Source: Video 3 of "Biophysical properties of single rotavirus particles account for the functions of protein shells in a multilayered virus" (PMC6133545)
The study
The authors use atomic force microscopy (AFM) in liquid to image and push on individual rotavirus particles with three, two or one protein shells, and compare their mechanical properties.

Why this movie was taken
It is the repeated low-force loading ("mechanical fatigue") test of one double-layered particle (DLP). DLPs are made by removing the outermost shell (VP4 and VP7) from purified virus of simian strain SA11-C4111 with EDTA; VP6 forms their outer shell and VP2 the inner one. The particle sits on graphite in TNC buffer, which contains calcium. The tip presses at every pixel with 60-70 pN, so each image is also one loading cycle. There are 17 images over about 45 min (about 2.6 min each); 1 pixel = 2.0 nm. Playback may repeat the series. Left: AFM topography, with no fluorescent label; the colours are those of the surface rendering. White arrows mark the line measured. Right: height profile along that line, in nm.

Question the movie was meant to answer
Do the shape, surface and height of a DLP change under repeated gentle loading, and if so, where and how quickly?

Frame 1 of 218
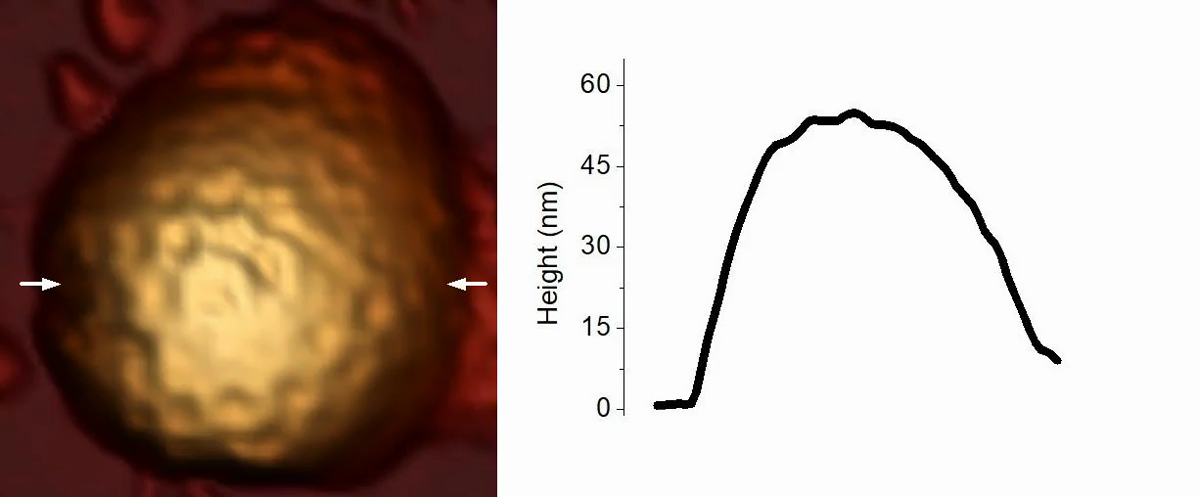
The particle is a rotavirus DLP, the form that normally works inside the infected cell. When a virion enters and meets low calcium, it sheds VP7 and VP4, and the remaining particle transcribes its enclosed double-stranded RNA segments, releasing the mRNA through channels at the five-fold vertices. From structural work, 260 VP6 trimers form the outer lattice, pierced by 132 channels, over a thin shell of 120 VP2 copies that holds the genome and polymerases. VP6 therefore has to brace VP2 while leaving the channels open. Here EDTA did the uncoating, and the experiment asks how well contacts between VP6 trimers, and between VP6 and VP2, survive repeated pushes far gentler than those used to break a shell.

At the start the particle stands as one closed, rounded dome, with no obvious hole or collapse. Knobs and pits on its flanks probably reflect VP6 trimers and the channels between them; the crown looks smoother, with a curved groove beside it, so I would not call the lattice perfect. The profile peaks near 55 nm, below the roughly 70 nm expected for a DLP, perhaps through flattening on graphite, tip indentation or prior damage. Its sloping side is partly tip broadening. This image is already one loading cycle, so 55 nm is the working baseline.

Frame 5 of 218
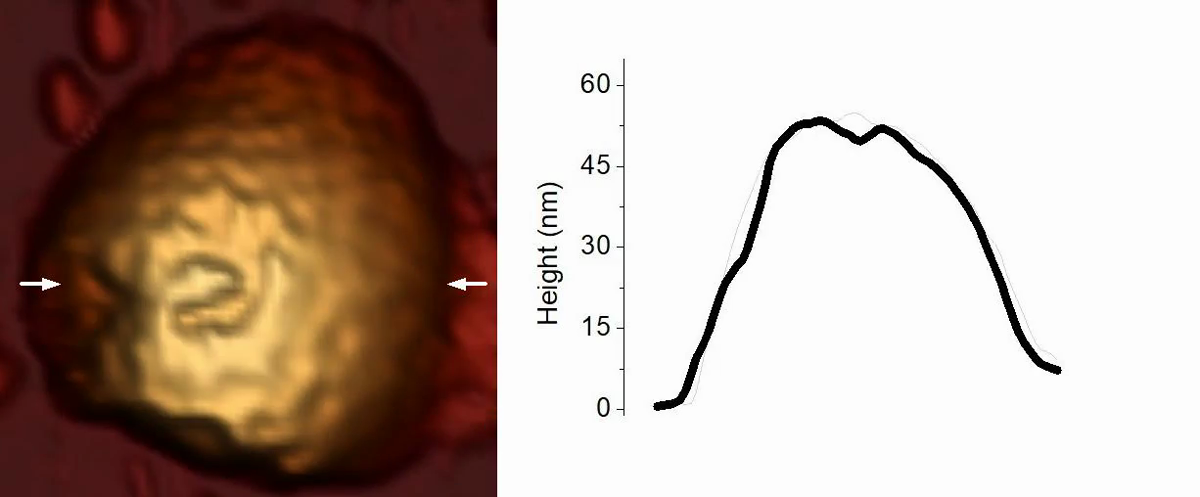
The DLP is starting to fail locally while most of its shell still bears load: within one loading cycle, the VP6 layer has given way along one flank and begun to open at the crown. The flank shows the greater loss. Its surface now falls to a low ledge near 28 nm, and allowing for a small drift of the image it lies about 10 nm below where it stood, roughly the height of a VP6 trimer above VP2. The lower margin beside it has a new bite with a steep edge. Subunits were probably lost there or pushed outward, since the foot of the flank has also spread.

Curved grooves now cut the smooth crown, where the profile dips to about 50 nm, only 3-4 nm below the coat that covered the same spot. That dip is too shallow to prove a full-depth gap: trimers may have tilted, sunk or detached, since the tip cannot reach the bottom of a narrow cleft. The remaining crown still reaches about 53 nm, which argues against general collapse and suggests that weak contacts between neighbouring trimers yield first, at more than one place. The crown opening may have started from the groove noted earlier, which lies close by.

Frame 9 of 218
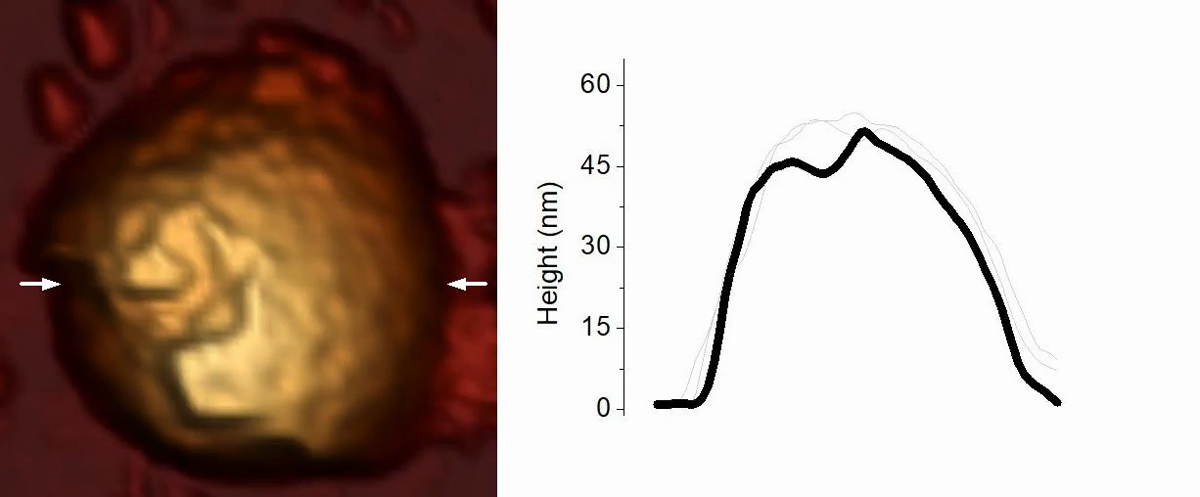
The VP6 shell is now coming away in whole areas on one side of the particle. The lower part of the damaged flank has lost its knobs and lies low and smooth, so the bite at the margin has probably spread inward as a stripped area. Above it the crown cracks of the previous image have given way to a sunken patch with an angular, stepped rim, probably wide enough to have held several trimers. Along the measured line this part of the crown has dropped from about 53 nm to 44-46 nm, while the neighbouring crown still stands near 51 nm. A loss of 8-10 nm, allowing for drift, approaches the height of a VP6 trimer, so trimer loss down to or near VP2 is now more likely than simple tilting. Knobs within the crown patch may be leftover or displaced trimers, and VP2 sagging could contribute.

The low ledge on the flank has gone and the slope is steeper, suggesting that loosened subunits were swept off. This is the third image, so each change took about one cycle. Trimers at a broken edge have fewer neighbours, which probably helps the gap spread.

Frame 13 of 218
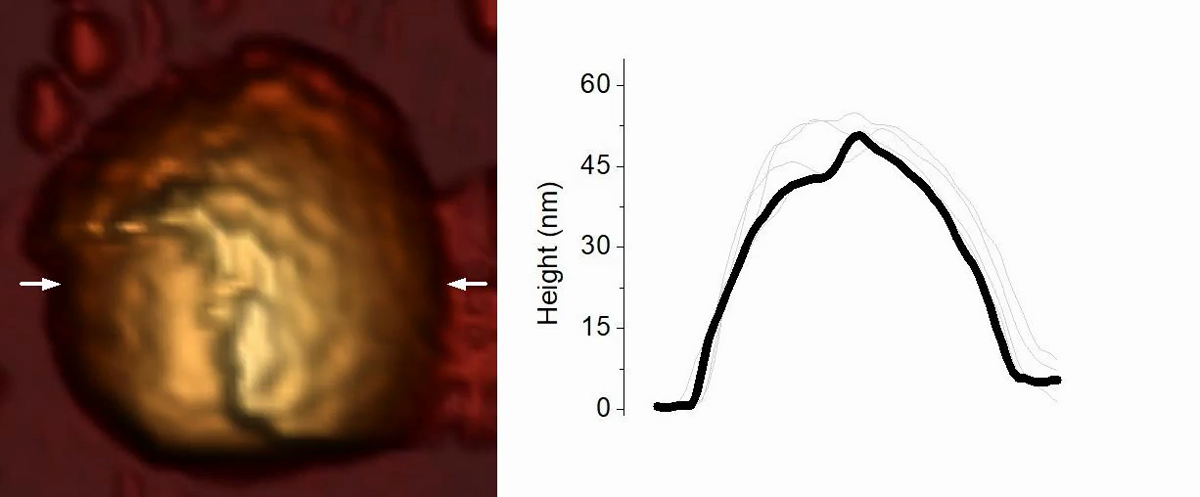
The DLP is losing its VP6 coat as a spreading sheet, while a lower layer beneath it still carries load. The flank was already stripped in the previous image; in about one more cycle the sunken crown patch has joined it, giving one broad bare region. The patch's leftover knobs are gone, and the lobe of VP6 that projected over this side has been cut back to a narrow strip along the new edge.

The exposed surface is smooth and evenly curved, with a shoulder at 42-43 nm and a step of about 8 nm up to the remaining coat. Allowing for drift, it lies roughly 12 nm below the coat that covered the same part of the crown at the start. Both values fit one VP6 trimer layer over VP2, so this is probably the inner shell, although the image cannot identify the protein. Its rounded shape weakens VP2 sagging as the main cause. The remaining crown holds near 51 nm, so VP6 away from the edge is still well anchored. Short streaks at the rim are probably loosened subunits dragged by the tip, consistent with loss from the broken edge.

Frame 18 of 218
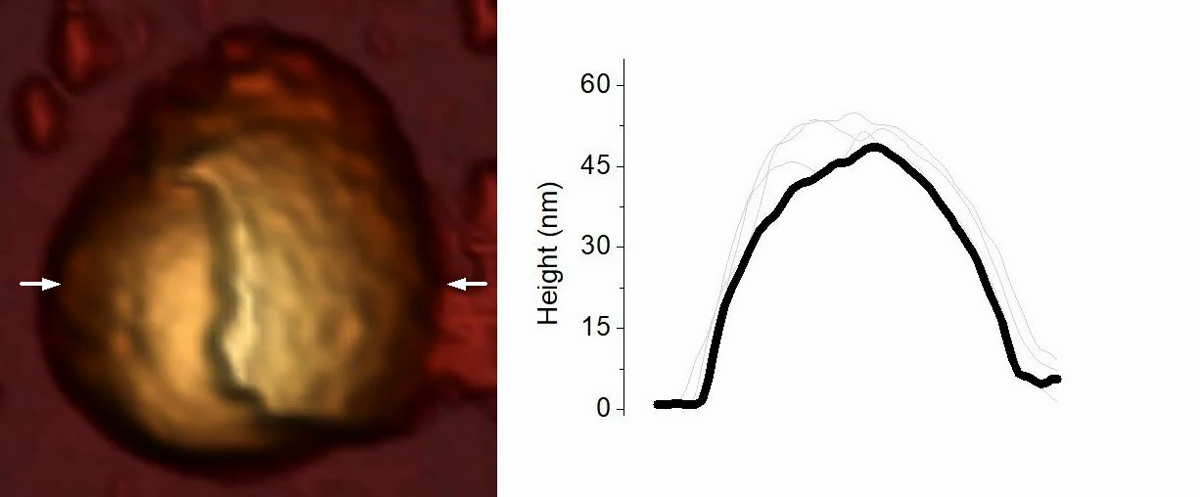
The DLP keeps losing VP6 from the broken edge, and the loss now runs along the edge instead of opening new holes. In about one more cycle, the ragged rim and its dragged fragments have been trimmed into one long, nearly continuous border from the upper flank to the lower margin. The coat above the old bare patch has also gone, leaving a notch in the particle's outline there. Edge trimers have fewer lateral partners, so a protruding piece is probably removed more easily than one within the sheet.

The uncovered surface stays smooth and rounded at about 42 nm, so the presumed VP2 shell still supports the tip. The coat's peak along the line has slipped from 51 to about 48.5 nm and sits farther from the damage. The step there is now only a few nanometres, less than a full trimer, so I would not treat the earlier 8 nm step as a fixed layer thickness: edge trimers may be tilted or compressed, or the inner shell may simply rise toward its centre.

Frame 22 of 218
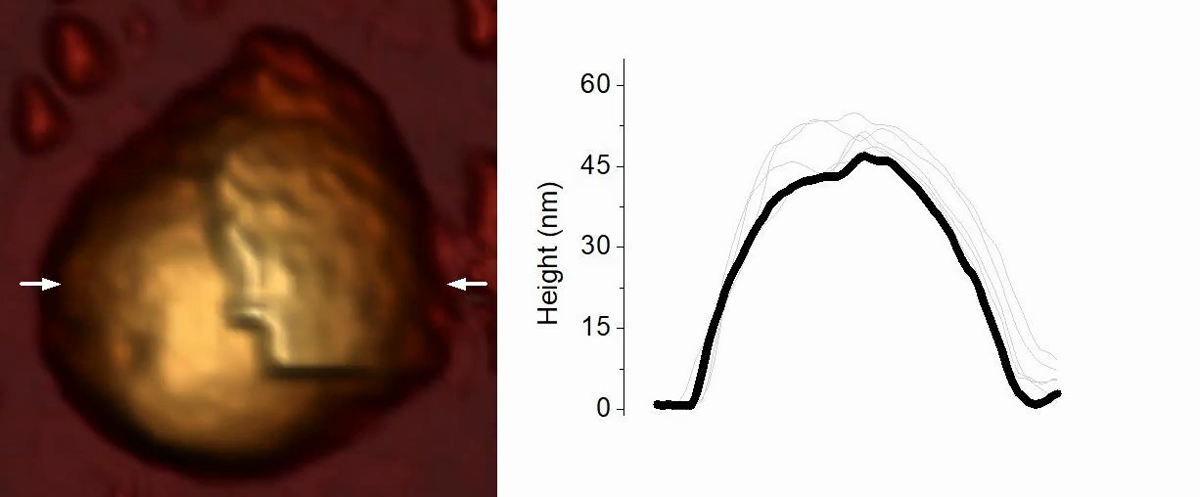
The VP6 coat is still peeling back from its free edge, mostly at the lower flank and the upper shoulder, while the layer beneath holds its height. In about one more cycle the lower part of the coat has retreated toward the crown, leaving a stepped corner, and the upper shoulder has been cut back, narrowing the particle there.

The new lower border is strikingly straight and parallel to the profile line. If that is the fast scan direction, it may mark the moment a group of trimers detached between scan lines, not a natural lattice seam. That would make this loss sudden and cooperative, perhaps because removing one trimer frees its neighbours.

The uncovered shell now forms a broad plateau at 42-43 nm, matching its earlier shoulder, so the presumed VP2 layer has not measurably sagged under repeated contact. The coat beside it peaks near 47 nm. That step of about 4 nm remains below a full trimer height, so tilted or compressed edge trimers are still possible. The remaining sheet looks more furrowed, perhaps because its trimers are loosening.

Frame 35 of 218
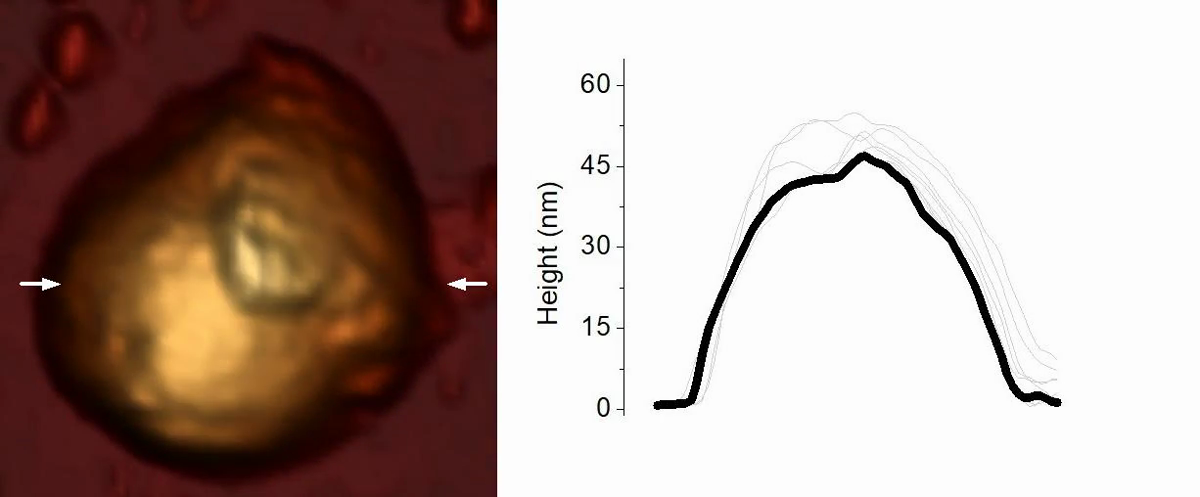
The VP6 coat is shrinking toward a small cap on the crown, over about three more loading cycles (roughly 8 min). Its lower border retreats in the first and third of these images; in the second it stays in place while its far end and inner corner are trimmed, and the upper sheet changes shape and shrinks. Loss then reaches the flank beyond the crown, where the profile gains a shoulder near 33 nm and sits about 2 nm lower than before. The coat is therefore now being lost on several sides, so its edge trimers probably have even fewer neighbours to brace them.

The straight lower border moves up, then holds the same position on the particle for a cycle while getting shorter, and finally becomes rounded. A mark left by one mid-scan detachment should not persist like that, so it is probably a real edge of the sheet, perhaps cut where line-by-line stripping by the tip happened to stop. Its rounding argues against a fixed lattice seam. Lumps on the lower flank are probably leftover or redeposited VP6.

The cap still peaks near 47 nm and the smooth plateau stays at 42-43 nm, so the presumed VP2 shell keeps its height while its cover is stripped. The weak links so far appear to be VP6-VP6 and VP6-VP2 contacts.

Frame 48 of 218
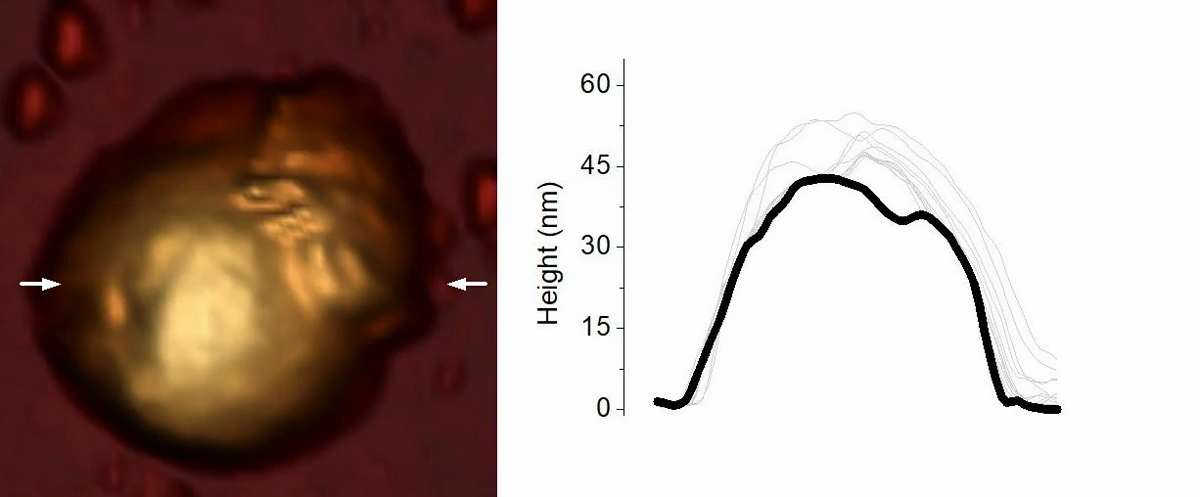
The DLP has now lost the VP6 cap from its crown, and it went abruptly after holding out for about two cycles. During those cycles the cap kept its height near 47 nm while VP6 was trimmed from around it: lumps on the lower flank disappeared and the upper projection was cut back. In the third image the cap is gone, leaving short ridges on the far flank, probably broken or tilted VP6 remnants, some dragged by the tip. Shrinking support around an island, then sudden release, fits cooperative loss of neighbouring trimers.

Where the cap stood, the profile falls 6-9 nm to about 35-40 nm, so the inner surface slopes down beneath it. My earlier 4 nm step therefore underestimated the cap's thickness, and the inner shell does not rise under it as I suggested.

The bare side is also changing. While the cap was still in place, a small raised lump with a hollow beside it appeared on the flank stripped first, and both have lasted through these three images. The profile there lies about 3 nm lower than before, partly because drift brings the line closer to the hollow. This may be a first local dent in the presumed VP2 shell, or a redeposited fragment beside a weak spot. The rest of that shell is now the particle's summit, still at 43 nm; its brighter look is probably display rescaling. A small dip near 35 nm may mark the border with remaining VP6.

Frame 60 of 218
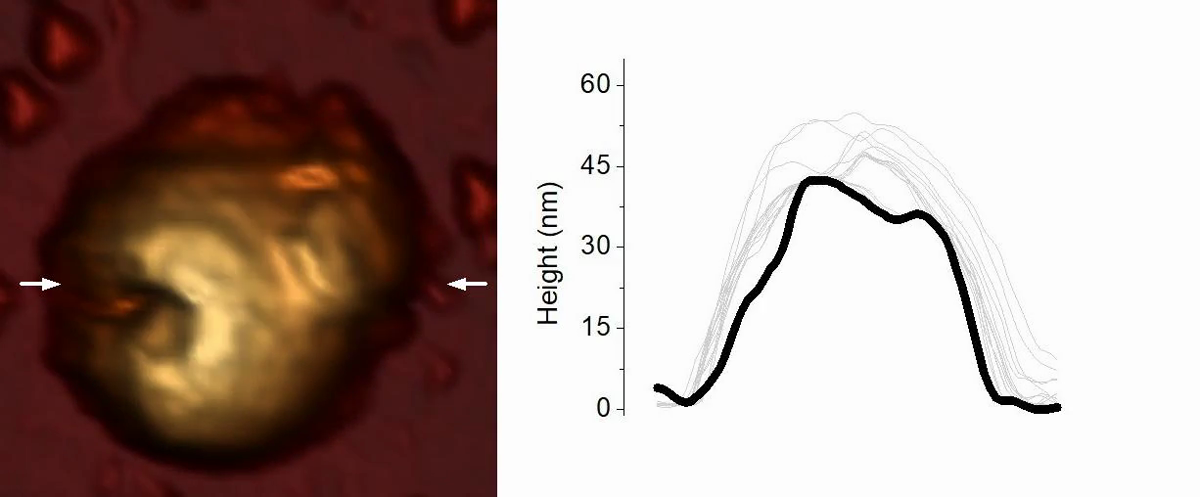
The presumed VP2 shell is now failing, on the flank where VP6 was first lost and at the lump and hollow noted in the last images. Over about three cycles (roughly 8 min), a shallow crease appears near the bare summit, then a cleft opens from the hollow toward it, and in the latest image this becomes a deep, steep-walled notch. The profile there has fallen about 10 nm, from 30 to 20 nm at the old shoulder, and neighbouring debris drifts too little to explain it.

VP2 is only a few nanometres thick, so this drop suggests a breach or local caving-in; loss of residual VP6 is less likely on such a smooth surface. The earlier hollow was therefore probably a first dent in the inner shell, formed while the VP6 cap was still attached. Missing VP6 on this flank may have left VP2 unbraced, or repeated contact may simply have fatigued it; loss of the cap was not needed to start the damage. The summit still holds 42-43 nm, so the rest of the shell carries load. A new low mound, about 4 nm high, on the graphite beside the notch could be its first debris. RNA release cannot be judged.

VP6 remnants on the far flank also thin, and a straight step across the upper shoulder suggests another sudden loss along a scan line.

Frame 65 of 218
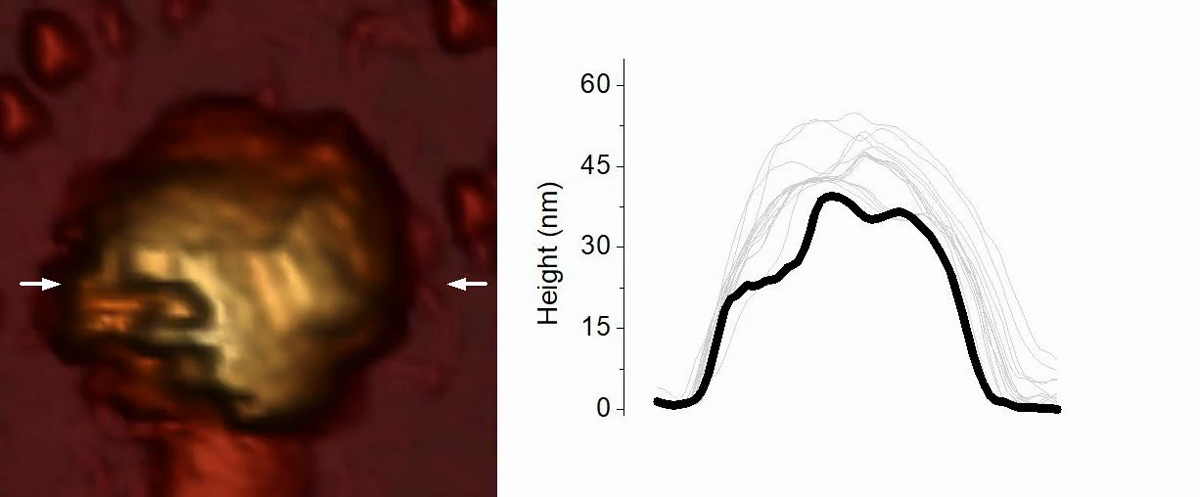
The presumed VP2 shell goes from a local notch to a broad breach in about one more loading cycle. The wall from the notch down to the lower margin has caved in or been carried away, leaving steep, ragged edges. The profile now has a ledge near 23-27 nm where it recently climbed to about 40. A fall of up to about 13 nm exceeds the thickness of VP2, so the inner shell has probably lost continuity, exposing contents or folded wall fragments.

The summit's remnant reaches only about 39-40 nm, so the old summit held for just one cycle beside the deep notch. The far flank keeps its 36 nm shoulder, so failure spreads from the wound, probably because broken VP2 edges lack neighbours to brace them. The outer flank is streaked and, allowing for drift, stands only 2-3 nm higher, which may be mobile material pushed outward.

A low patch now spreads from the broken margin onto the graphite: dragged shell protein, released RNA with polymerases, or both; topography cannot tell.

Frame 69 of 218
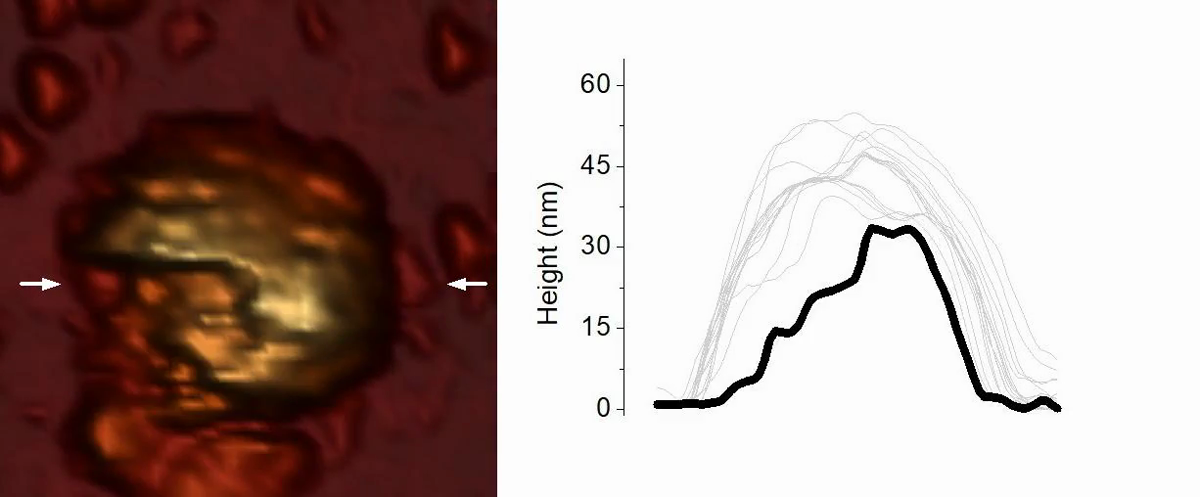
The DLP is now disintegrating: in about one more loading cycle, its broken side collapses from a ledged wound into a rugged ramp of debris. The outer flank, recently near 21-23 nm, is down to steps of about 5 and 14 nm, so wall there has gone almost to the graphite. Farther in, material at 20-24 nm is probably condensed RNA, polymerases or folded shell.

Landmark debris has drifted clearly, so the profile crosses a different part of the particle, and the 39 nm to 33 nm fall in its peak is not a pure height loss. Allowing for that drift, the breach has still widened toward the upper flank. Its long straight edge may again mark a mid-scan loss. The far wall still stands near 33 nm.

The patch beside the wound is broader and has a raised rim, consistent with continued spillage. New streaks across the surviving surface suggest loosened subunits there too. This is probably the final image of the series, so about 45 min of gentle loading took the particle from VP6 loss to core rupture.

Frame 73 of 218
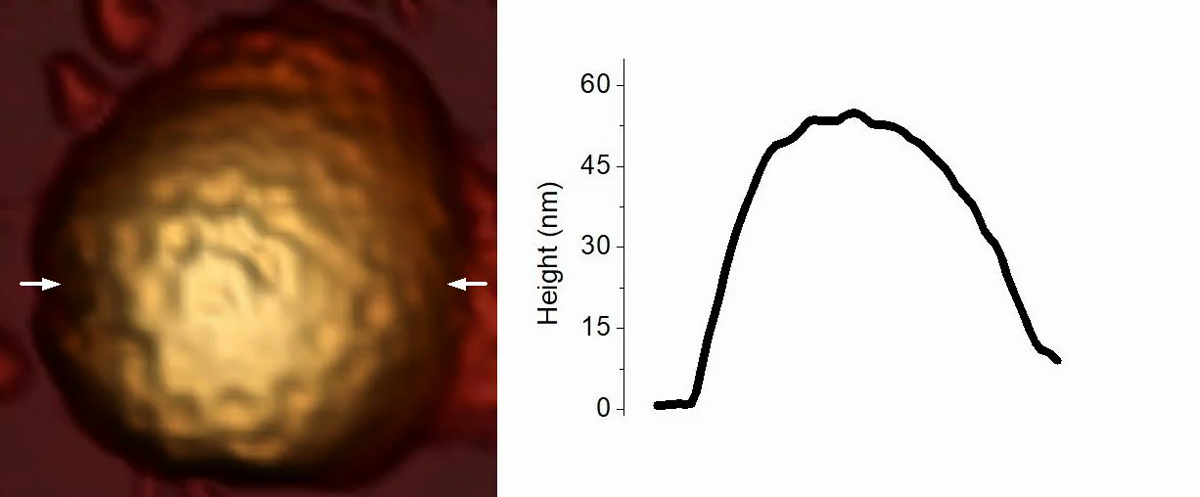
The particle has not healed. The series has started again from its first image, shown by the unchanged 55 nm opening profile and the cleared earlier traces, so the ruptured core was indeed the endpoint. A DLP this damaged has no plausible way to rebuild its shells on graphite within one cycle.

The return allows a direct before-and-after comparison. The starting DLP is a closed dome with knobs and pits over its flanks. Its curved groove lies on the crown, near the first crown opening, and may have been a weak spot there, either a native defect or damage from this first scan. It does not explain the other first break, along one flank and the lower margin, where the early loss was deeper. About 45 min later the measured line peaks near 33 nm, though by then it crosses about a fifth of a particle width away from its starting place, so part of that fall is drift.

Gentle pushes thus accompany damage in order: VP6 peels from its broken edges, the presumed VP2 shell dents on the side stripped first, and after the last VP6 leaves the crown it ruptures there. With one particle and no unloaded control, spontaneous weakening over time cannot be separated from fatigue.

